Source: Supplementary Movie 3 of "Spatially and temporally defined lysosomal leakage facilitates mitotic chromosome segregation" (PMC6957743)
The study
The authors ask whether lysosomes and the proteases they contain, especially cathepsin B, have any role in mitosis. They use cultured human cells and mouse tissues, and block lysosomal function with drugs or genetically.

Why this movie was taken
It is the concanamycin A condition in a set of three, alongside a DMSO control and a direct cathepsin B inhibitor (Ca-074-Me). Concanamycin A (10 nM) inhibits the vacuolar H+-ATPase, so lysosomes do not acidify and cathepsin B is not proteolytically activated. The cells are human U2OS osteosarcoma cells, held in late G2 with a CDK1 inhibitor (RO3306), then released and treated for 2 h. H2B-EGFP (green) marks chromatin; mCherry-α-tubulin (red) marks microtubules. Single field, live spinning-disc confocal, merged maximum projections, one frame every 2 min; 40 frames, so about 78 min if none were dropped. No clock is printed. Scale bar 15 µm.

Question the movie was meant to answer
How do chromosomes and microtubules behave as cells divide when lysosomal acidification is blocked, and does this differ from control cells?

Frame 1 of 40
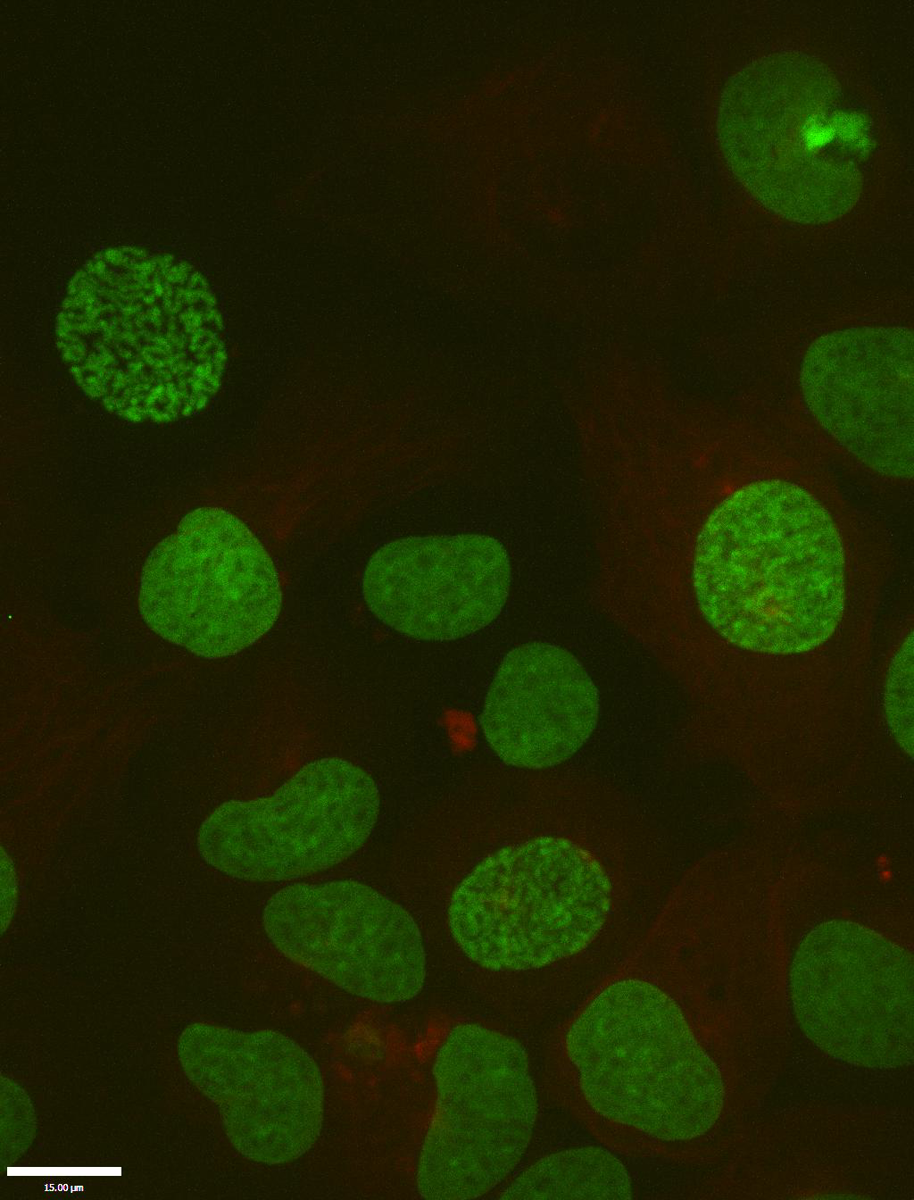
These U2OS cells have been freed from a CDK1 block, so they are leaving late G2 and entering mitosis out of step with one another. Normally, active CDK1-cyclin B drives condensin to compact the chromatin, the nuclear envelope breaks down, and centrosome-nucleated microtubules capture kinetochores. Once every chromosome is attached, the checkpoint releases APC/C and the sister chromatids separate. Here concanamycin A stops the V-ATPase from acidifying lysosomes, so cathepsin B should stay largely inactive. The test is whether chromosomes still condense, align and segregate cleanly. Lysosomes are unlabelled, so the movie can report only the consequences.

Three cells are already in prophase. The most advanced, at upper left, has resolved its H2B into distinct threads inside a round nucleus about 22 µm across, its smooth outline suggesting the envelope still confines them. The right-hand and lower-central nuclei are granular and less condensed, and the faint tubulin foci over or beside them are probably centrosomes. Most neighbours keep smooth interphase chromatin with dark nucleoli. No spindle is evident, and tubulin is dim, especially in the upper-left cell. At upper right, a dense H2B clump sits in a nuclear notch; it could be dying-cell debris or chromatin from an overlying cell. Condensation has therefore begun despite the drug, but nothing yet tests segregation.

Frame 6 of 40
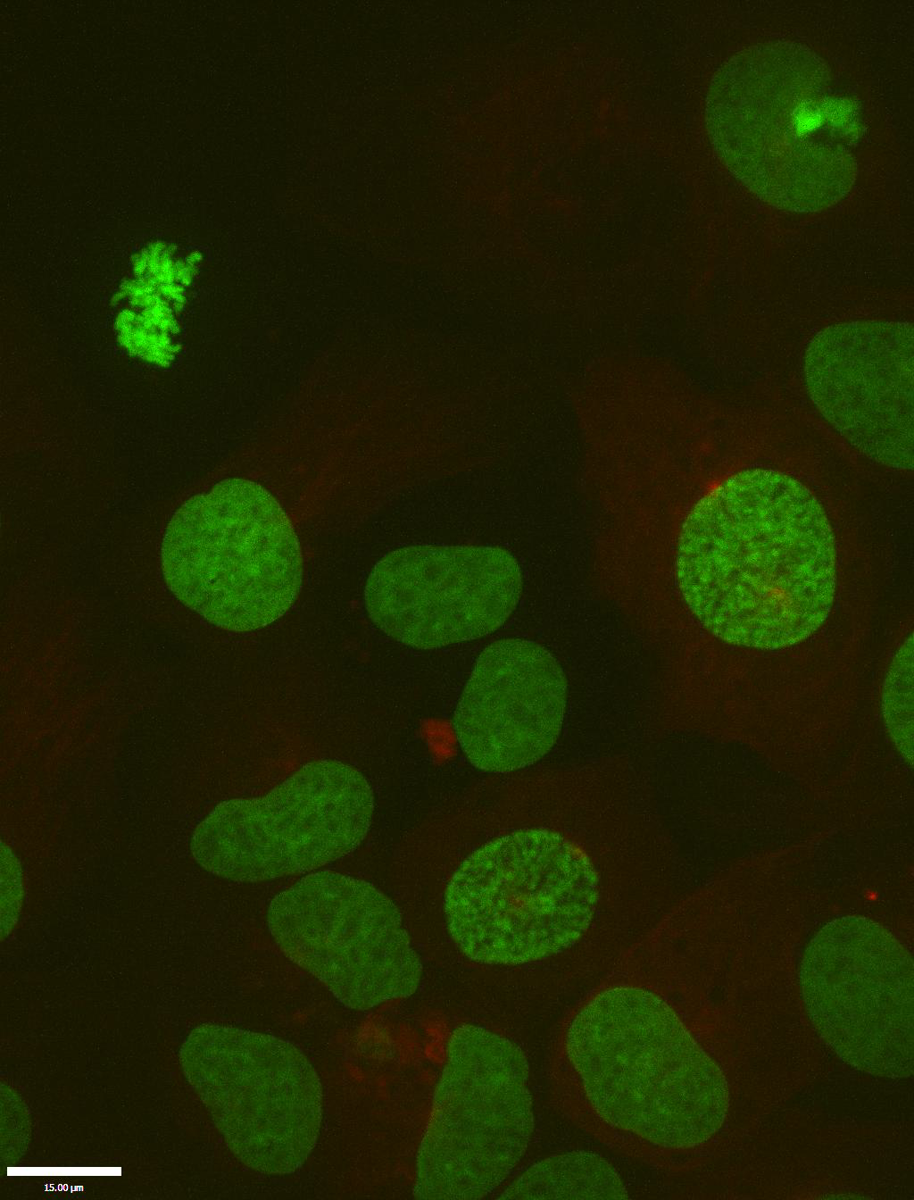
The upper-left cell has gone from prophase to a nearly complete metaphase plate in about 10 minutes, so blocking lysosomal acidification has not stopped this cell from congressing its chromosomes. Its H2B threads kept a round outline until about 2 minutes, then lost it by 4 minutes, which probably marks nuclear envelope breakdown. Without that barrier, microtubules can reach kinetochores. The chromosomes quickly drew inward, and an outlier visible at 8 minutes lay against the main mass by 10, leaving a ragged band about 17 µm long whose alignment is not yet complete. Motor-driven transport and kinetochore-microtubule attachment probably power this, but the spindle is inferred: this cell shows almost no mCherry-tubulin, most likely from low expression.

The other two prophase nuclei condense more slowly and keep smooth outlines. In each, one tubulin focus at the nuclear edge and another over the nucleus suggest separated centrosomes. The plate's looseness fits late prometaphase and is not yet a defect; segregation remains untested.

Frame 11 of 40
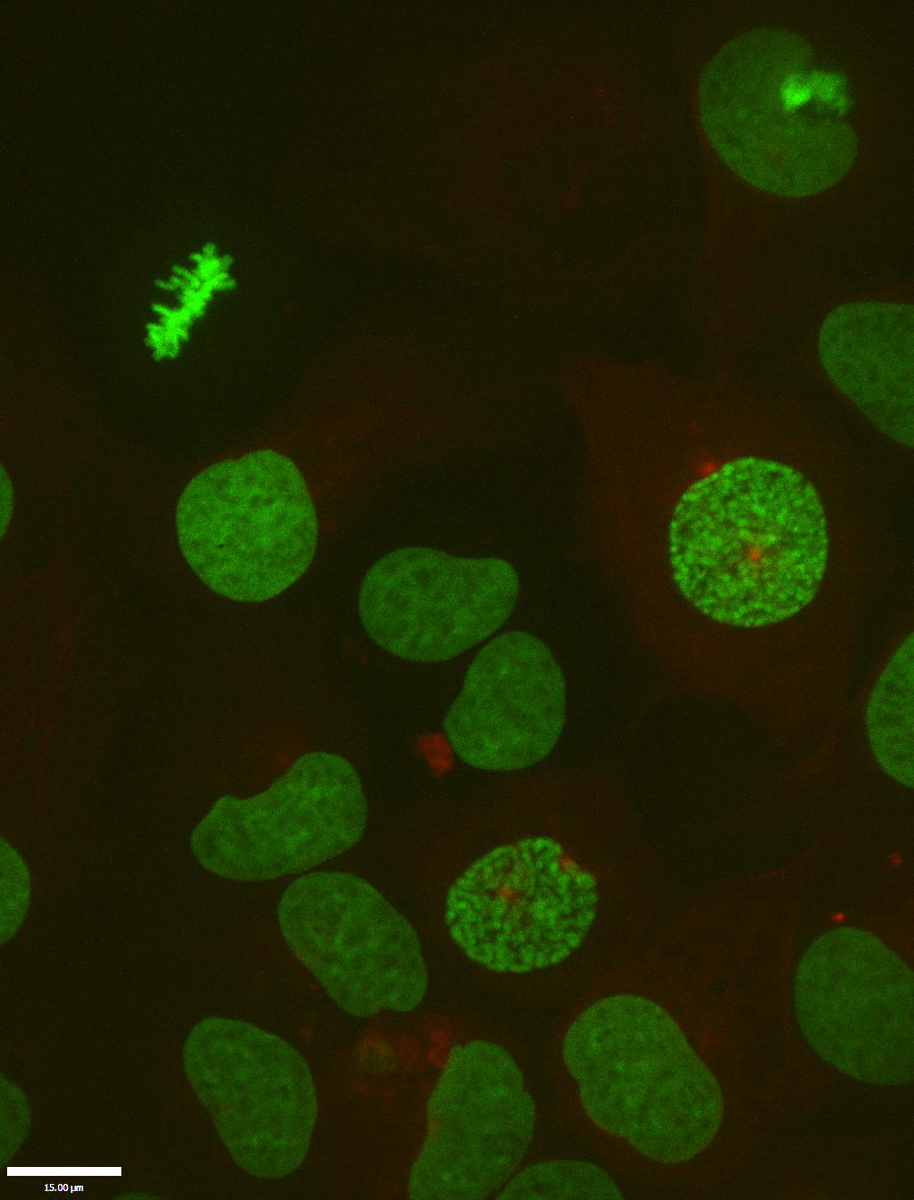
The upper-left cell has matured its loose chromosome band into a metaphase plate, so alignment proceeds despite concanamycin A. One small piece of chromatin sat off the plate at 12 minutes, was still faintly separate at 14, and was no longer separate by 16. The plate then narrowed and tilted, leaving a slim core with chromosome arms projecting to both sides. Kinetochore-microtubule dynamics and kinesin-8 activity probably damp chromosome oscillations, while the unseen spindle rotates. The sisters have not separated about 16 minutes after presumed envelope breakdown. In other human cells that wait is ordinary, so it does not yet indicate checkpoint delay.

The other two prophase cells have condensed their chromatin further but still confine it. Their tubulin foci are brighter, consistent with maturing centrosomes nucleating more microtubules. In the lower cell, one focus now sits in a notch of the nuclear edge, possibly because dynein is drawing the envelope around the centrosome before breakdown.

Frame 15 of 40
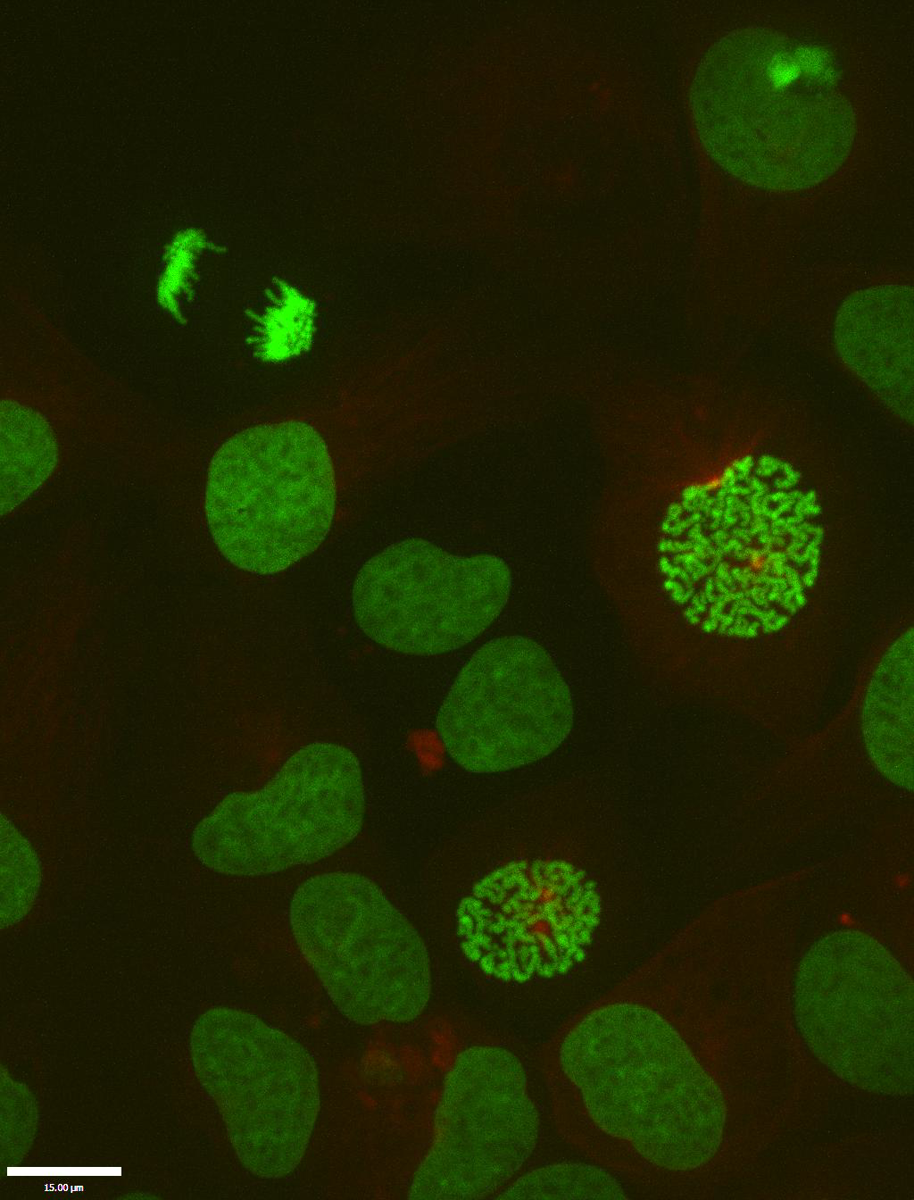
The upper-left cell has entered anaphase, so with lysosomal acidification blocked it could still satisfy the checkpoint and separate its sister chromatids. Its plate was tightest at 24 minutes and split by 26, about 22 minutes after presumed envelope breakdown, with no sign of a long arrest. APC/C presumably triggered separase to cut cohesin. The sister masses moved from roughly 9 to 16 µm apart in the next 2 minutes, probably through kinetochore-microtubule shortening plus spindle elongation. Thin chromatin strands spanned the edges at 26 minutes, but the gap is clear at 28; they were probably trailing arms rather than lasting bridges. No lagging chromosome is evident.

The other two cells have resolved their chromatin into distinct chromosomes, but their centrosomes are placed differently. In the lower cell the nuclear notch is gone, and from 24 minutes both tubulin foci lie over the nucleus, only about 2-4.5 µm apart in projection, although depth could hide a wider gap. Its edge has become irregular and tubulin has brightened among its chromosomes, suggesting envelope breakdown and early spindle assembly. In the right-hand cell the foci are about 12 µm apart, one at the nuclear edge, where tubulin is spreading; breakdown is probably starting or imminent.

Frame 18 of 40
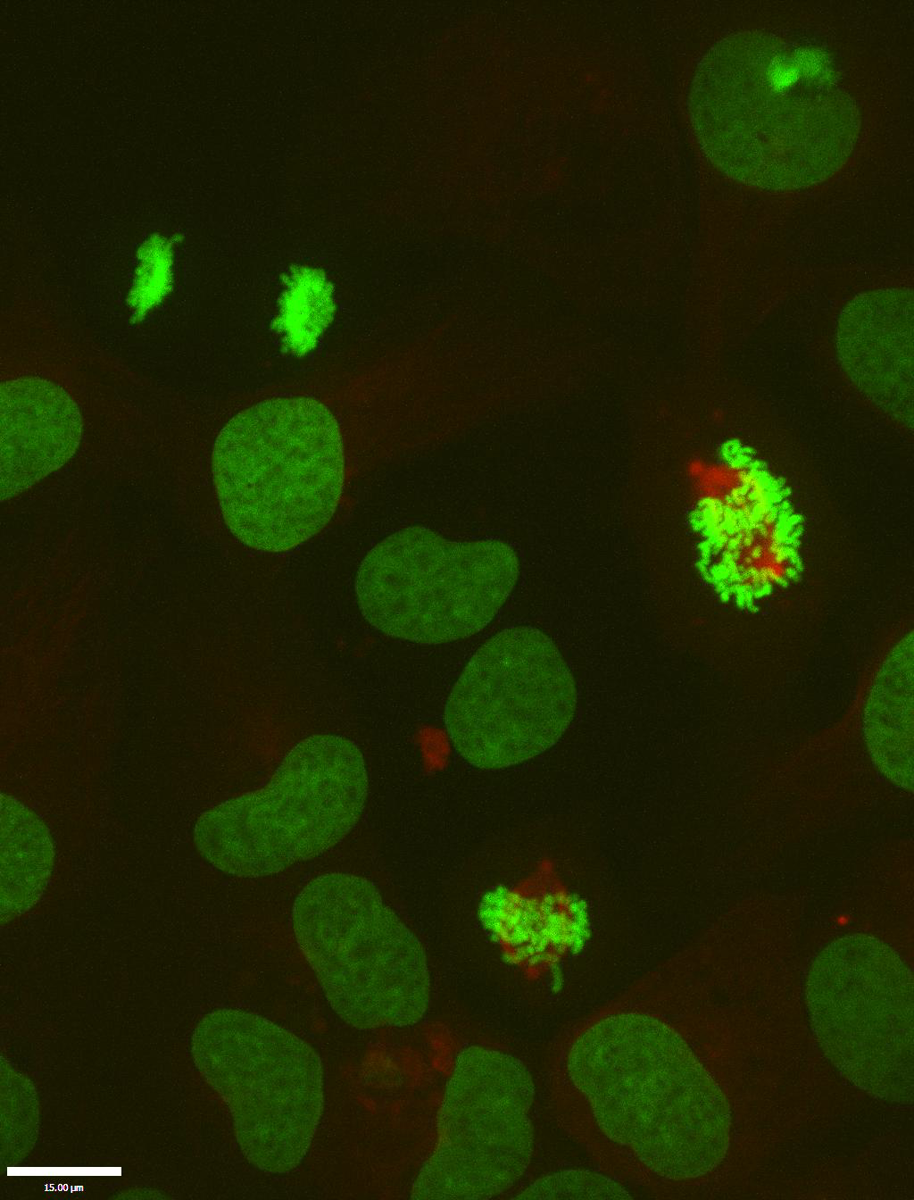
The lower cell has built a bipolar spindle and is gathering its chromosomes onto it, so this process, only inferred in the first cell, is now visible with lysosomal acidification blocked. At 30 minutes its chromosomes ringed a tubulin-rich core; by 34 they form a broad band between two tubulin-rich poles about 13 µm apart. The poles, close together in projection at 28 minutes, have therefore separated further or turned into view. One chromosome projects beside the lower pole, probably awaiting congression by motors such as CENP-E. That is ordinary in prometaphase.

The right-hand cell lost its round chromatin outline between 30 and 32 minutes, probably marking envelope breakdown. Its tubulin foci have grown into two dense asters, and its chromosomes are being drawn into an elongated, still disordered mass.

The upper-left cell's sister masses moved from about 16 to 21 µm apart, slowing as anaphase neared completion. Their trailing arms shortened and the masses became more compact, with no visible bridge or lagging chromosome. This supports the trailing-arm reading, but neither decondensation nor a furrow is evident yet.

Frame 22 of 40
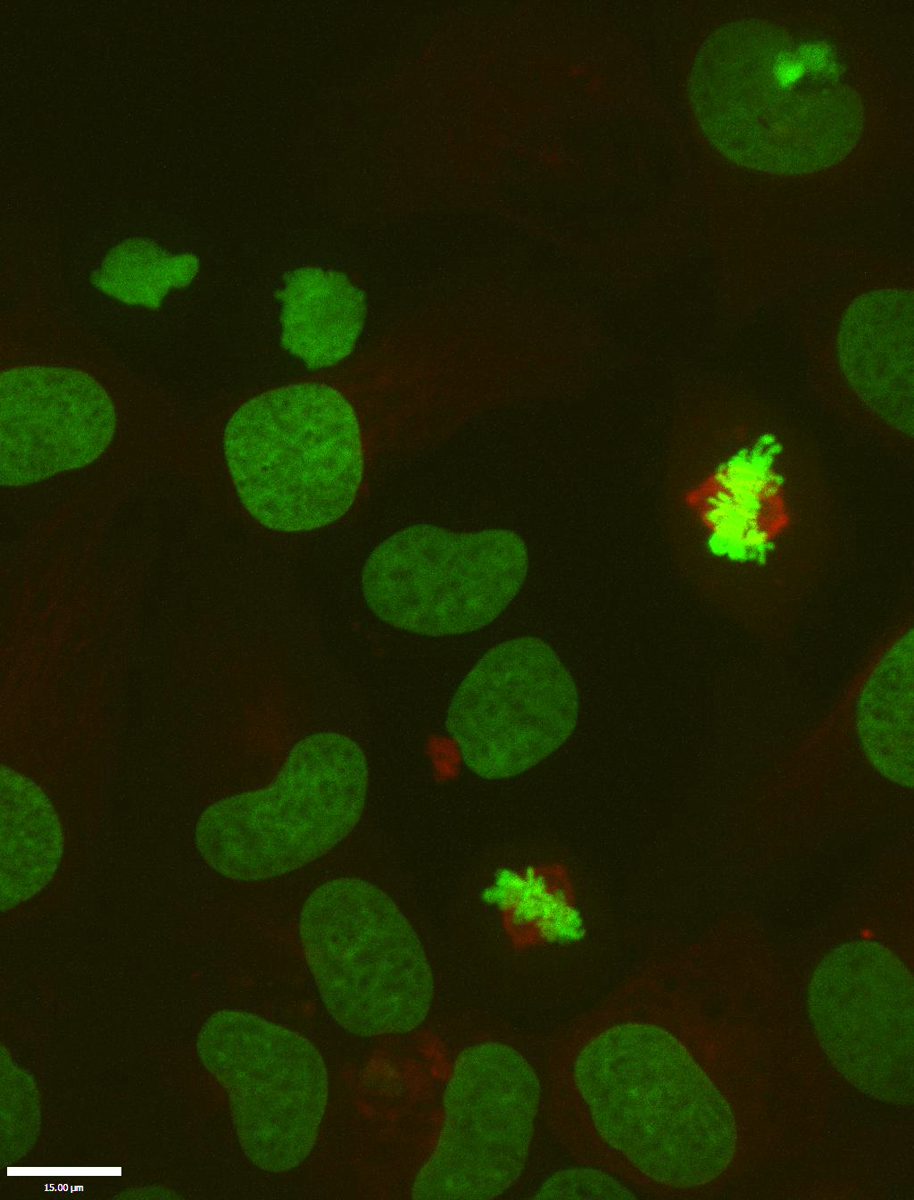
The upper-left cell has moved from anaphase into telophase, so with lysosomal acidification blocked its daughters can begin rebuilding nuclei. Over 36-42 minutes, starting about 10 minutes after the sisters split, their H2B masses lose chromosome texture, dim and broaden. This fits decondensation as phosphatases reverse CDK1 phosphorylation, probably while a nuclear envelope reassembles. The masses drift from about 21 to 24 µm apart with no chromatin between them. One daughter is lobed and the other ragged, common in young nuclei and not yet a defect. Cytokinesis cannot be judged with so little tubulin signal.

The right-hand cell has turned its disordered chromosomes into a rough plate across a bipolar spindle. Chromosomes stranded beyond one pole at 36 minutes rejoined by 40-42, probably through motor-driven congression.

The lower cell recovered its polar chromosome by 36 minutes; another piece protruded toward the opposite pole at 38 and rejoined by 40. Its spindle has tilted, but the sisters remain together.

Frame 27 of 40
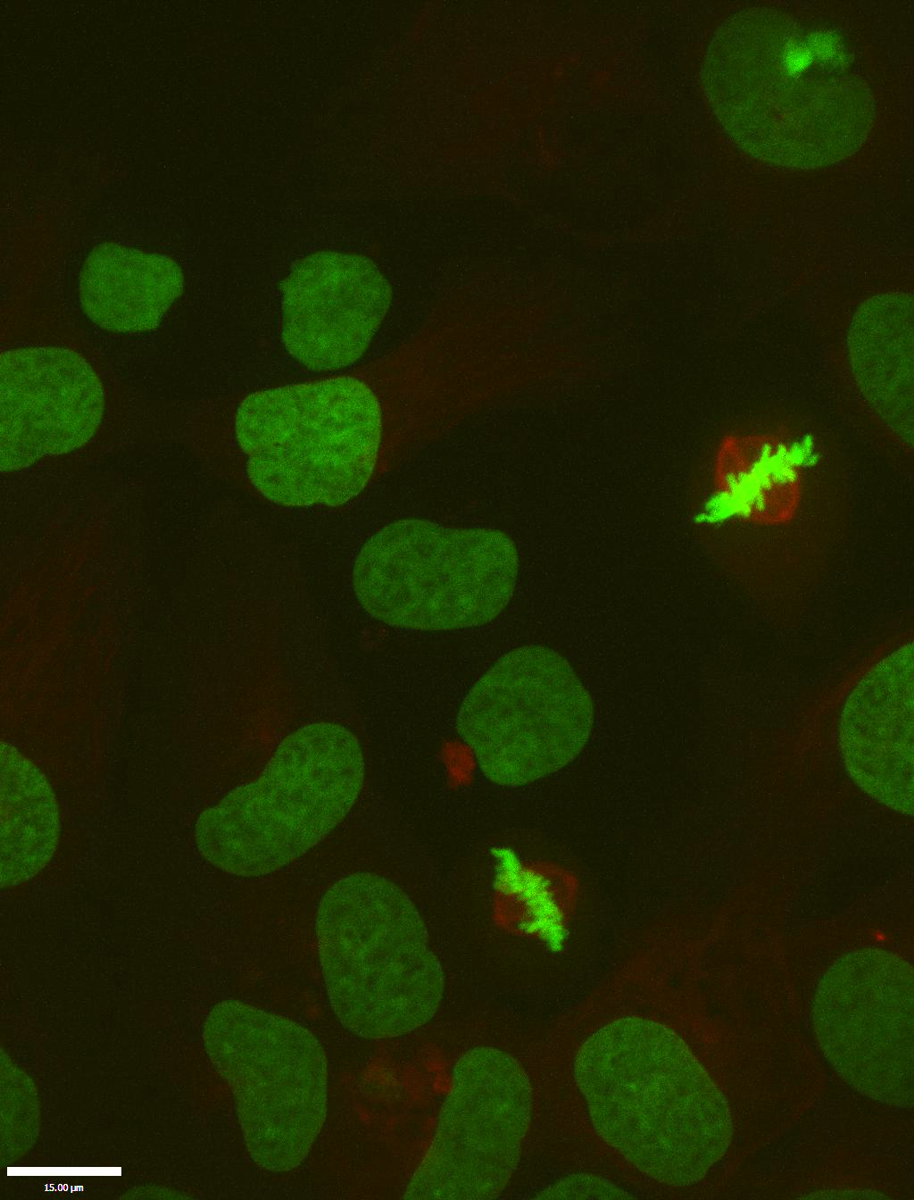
The two younger mitotic cells have tightened their chromosomes into metaphase plates, so bipolar alignment continues with lysosomal acidification blocked. The right-hand cell narrows its broad chromosome mass to a slim band about 19 µm long, with tubulin-rich half-spindles on either side and poles about 13 µm apart. Both plates turn as their spindles rotate, probably pulled by cortical dynein on astral microtubules. Neither cell has separated its sisters, about 20-24 minutes after presumed envelope breakdown. The first cell took about 22, so this is no evidence of arrest.

The upper-left cell's daughters have enlarged and smoothed their nuclei while H2B dims, the lobed one losing its protrusion. This supports the earlier reading of normal young nuclei and fits nuclear import driving growth as chromatin decondenses. They drift to about 27 µm apart, with no visible chromatin bridge, but cytokinesis remains unresolved. The interphase nucleus just below them flattens and becomes indented, possibly squeezed by a respreading daughter.

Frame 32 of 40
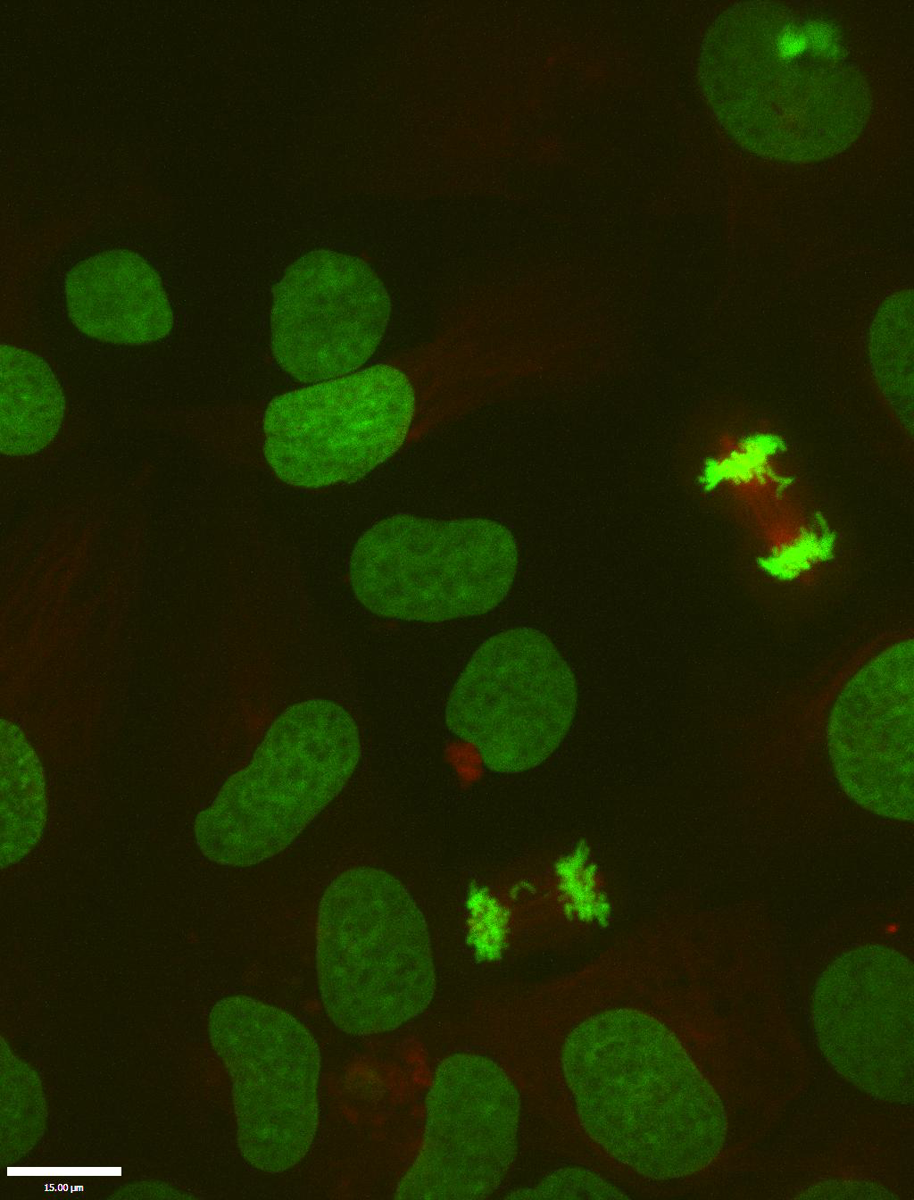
Both younger cells have now separated their sisters, and the lower one has left chromatin lagging between them, the first apparent segregation error here. Their plates held until 56 minutes and split by 58, roughly 26-30 minutes after presumed envelope breakdown. That is slightly longer than the first cell's 22 but no arrest, so the checkpoint could still be satisfied. By 62 minutes the sister masses are about 14 µm apart in each cell.

In the lower cell, a small H2B piece lies between the masses from 58 minutes. It resembles two short parallel rods at 60 minutes and an arc at 62. A merotelic kinetochore pulled from both poles, which the checkpoint can miss, is one possible cause; the paired rods also fit sisters that failed to disjoin on time, and an acentric fragment could look similar. This cell's centrosomes were close together in projection near envelope breakdown, and in other cells closely spaced poles raise the fraction of improper attachments [PMC8629432]. U2OS cells also err without the drug: 18% of control cells in one live study left mitosis with lagging or misaligned chromosomes [PMC2408436]. One case therefore cannot be pinned on concanamycin A.

The right-hand cell's trailing arms mostly retract, one staying long, while tubulin fills its midzone, fitting central-spindle assembly. The older daughter nuclei keep enlarging.

